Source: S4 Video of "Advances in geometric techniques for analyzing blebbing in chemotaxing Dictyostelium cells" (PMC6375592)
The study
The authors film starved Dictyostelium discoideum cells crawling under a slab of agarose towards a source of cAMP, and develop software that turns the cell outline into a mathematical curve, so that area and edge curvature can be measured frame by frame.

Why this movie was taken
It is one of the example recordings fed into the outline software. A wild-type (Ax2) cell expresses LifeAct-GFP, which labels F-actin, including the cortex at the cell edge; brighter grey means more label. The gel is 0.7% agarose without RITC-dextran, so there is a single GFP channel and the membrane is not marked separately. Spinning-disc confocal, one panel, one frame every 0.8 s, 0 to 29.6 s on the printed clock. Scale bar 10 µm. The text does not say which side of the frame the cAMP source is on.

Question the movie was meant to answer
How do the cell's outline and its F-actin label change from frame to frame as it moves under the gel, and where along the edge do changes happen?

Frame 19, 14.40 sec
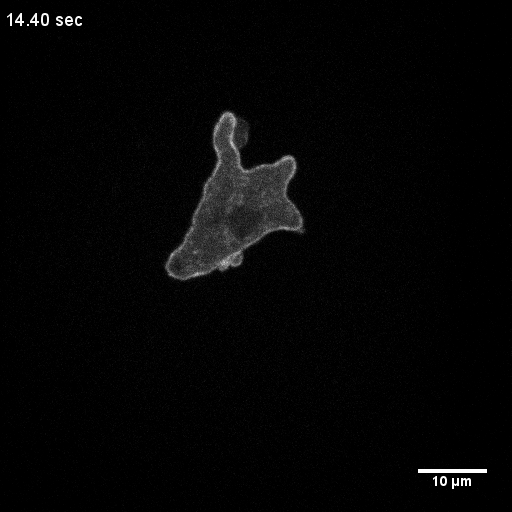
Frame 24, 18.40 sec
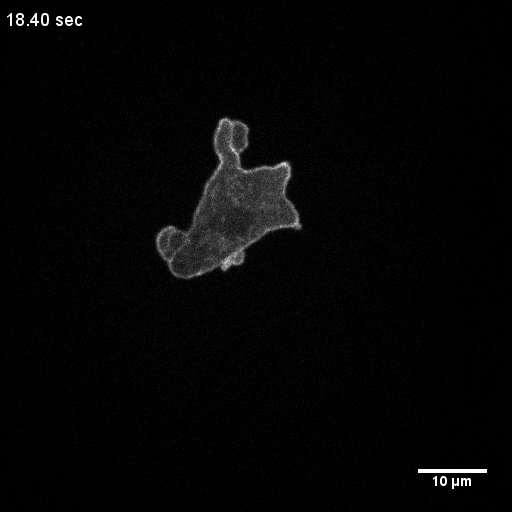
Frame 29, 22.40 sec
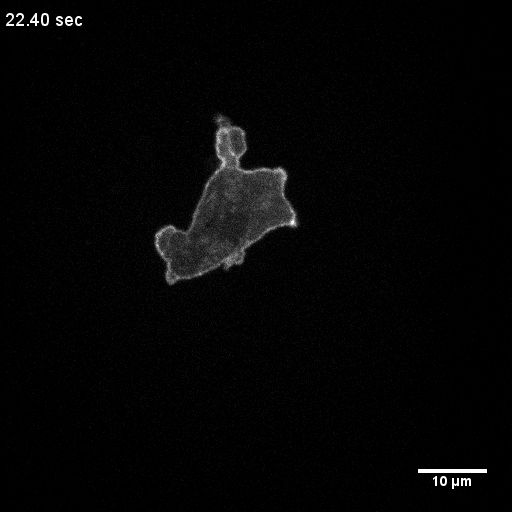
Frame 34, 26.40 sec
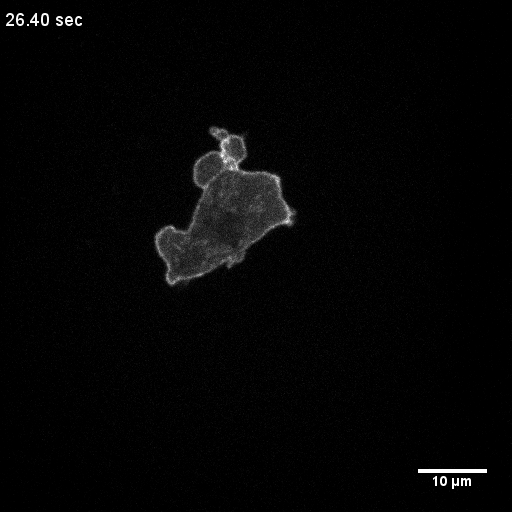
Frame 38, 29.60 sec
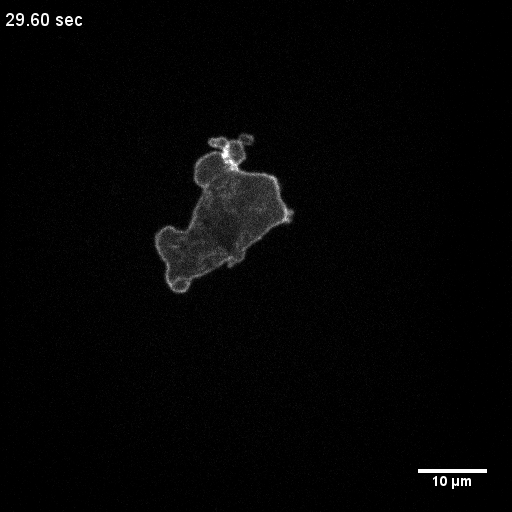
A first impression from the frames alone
A bleb outlives its parent lobe: the core collapses into F-actin clumps while the bleb stays round and fully ringed. Seen: the side bleb opens at 14.4 s, gains a rim by 15.2 s and keeps the old flank line as its inner wall. From about 22.4 s the lobe's original core and neck narrow into bright F-actin clumps, while the bleb-derived compartment stays rounded, dim inside and bounded by F-actin on all sides to the end. Known: an abandoned cortex is normally dismantled so that the bleb rejoins the cell body. Inference: the scar may have stayed as a working, contractile partition, so the core drained while the bleb kept its volume. The compartment could even be nearly isolated from the cell by the constricted neck. The background does not describe a bleb replacing the lobe that made it.

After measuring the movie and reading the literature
Retracting lobe collapses before the bleb beside it
In one crawling amoeba pulling in one of its arms, the arm's original core squeezed into a bright actin clump while a blister on its side stayed round and kept roughly its size for about ten seconds before it too began to shrink.

What could not be tested comes first: this is one GFP channel in one plane, so contraction, isolation and thickness are all untested, and the measured case is one lobe.

A Dictyostelium cell under agarose is withdrawing its upper lobe when a bleb opens on the lobe's right flank (frames 18-19). By frame 20 the bleb has an F-actin rim, and the old flank cortex remains as a line between bleb and lobe. Over the next 15 s the two halves part ways. The core narrows from 2.3 to 0.7 µm while its summed label stays roughly constant, so its brightness doubles; it becomes a bright bar running into the neck. The bleb keeps a steady rim and an area of 7.0-7.9 µm² to frame 34, then falls to 5.7 µm² as a daughter bleb grows from its corner. The observation stands, with two corrections: the bleb begins to shrink at the end, and its late inner wall is not an intact old cortex. The scar is a separate peak only until about frame 31.

The simplest account is retraction in which the lobe's mature cortex condenses first and the newer bleb lags. Of three bleb-bearing retracting lobes I compared, two show this order: this one, and S2's upper-left lobe, where a stump shrinks to a bright collar under a dim bleb that then disappears into the same clump. The third, S2's top lobe, goes against it: the scar fades and bleb and core merge before clumping. So the order is not a rule.

Scar lifetime is ordinary. Local contrast halves in about 8 s here, against 2.4 and 4 s for two other blebs of this cell and 5-6 s in S2. Published half-lives under agarose are 4 s unloaded and 11 s under load. Myosin is known to gather in scars, so contraction is plausible, but it is not shown here.

Isolation is weakly supported. Bleb cytosol matched the body's until frame 28, then rose to 1.1-1.3 times, which blur from the neighbouring clump can explain. Bleb loss (1.4 µm²) does not match daughter gain (2.1 µm²), so fluid transfer is not shown.

The paper's two figures with this cell (6B and 7) illustrate arc length and areas and measure a different bleb; the passages read do not mention this sequence. I found no report of a side bleb outlasting its parent lobe's core, but lingering scars, retraction and secondary blebs are known, so I call it a new case of a known kind.

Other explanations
(a) The scar is a lasting working partition (first reader). FOR: scar line resolvable for about 10 s while the core drains; its contrast halves in about 8 s, against 2.4 and 4 s in two other blebs of this cell. AGAINST: not separable after frame 31-32; part of the contrast measure is confounded by the core brightening; other work describes cytosol flowing through the porous cortex in blebbing (PMC5532237). About 0.15. (b) Isolation by the narrow neck. FOR: neck fills with bright F-actin from frame 33; bleb interior rises relative to the body. AGAINST: the rise can be blur from the clump, and starts at frame 29 before the neck fills. About 0.1. (c) Core left the focal plane. AGAINST: it brightens and stays sharp with its label kept; thickness change not excluded without z-stacks. About 0.1. (d) Bleaching, drift, splicing or display artefact: bleaching is smooth, frames are distinct, rim is steady; about 0.02. (a) and (b) may coexist with the best explanation.

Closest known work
Nearest: PMC7007555 (passages read): Dictyostelium under agarose; scars dissipate over a few tens of seconds, half-life 4±1 s in controls and 11±1 s at 400 Pa, and 'tend to linger'. Same: a lingering scar, within that range. Left as new: the order of collapse, core before bleb, in a retracting lobe (2 of 3 lobes). PMC9037949 (passages read): myosin II gathers in the scar before it degrades; no surviving bleb compartment. PMC5532237 (passages read): scar left behind and degraded; migratory blebs often not retracted. PMC8253594 (passages read): confined melanoma cells lacking ADF and cofilin-1 have long-necked blebs that fail to retract; other cell type and a knock-down. PMC6375592 is the source. PMC12699424 and PMC12869658: abstracts seen only.

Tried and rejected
A polar-ray contour fit gave no output; replaced by seeded watershed. A check's core width from frame 34 and neck width from frame 30 are wrong (they join the neck-left bleb); flank and rim peaks used instead. A check's frame 19 contour misses the unringed bleb and its frame 35 contour leaks into the neck. The scar tracker locks on to the collapsed core from frame 32. The bleb's mean-interior rise (51 to 68, frames 26-38) shrinks when rechecked with a dimmest-window measure (49 to 62) but does not vanish. Fluid transfer from bleb to daughter at constant total area: rejected, the sum varies. The first S2 upper-left crop missed the lobe; redone.

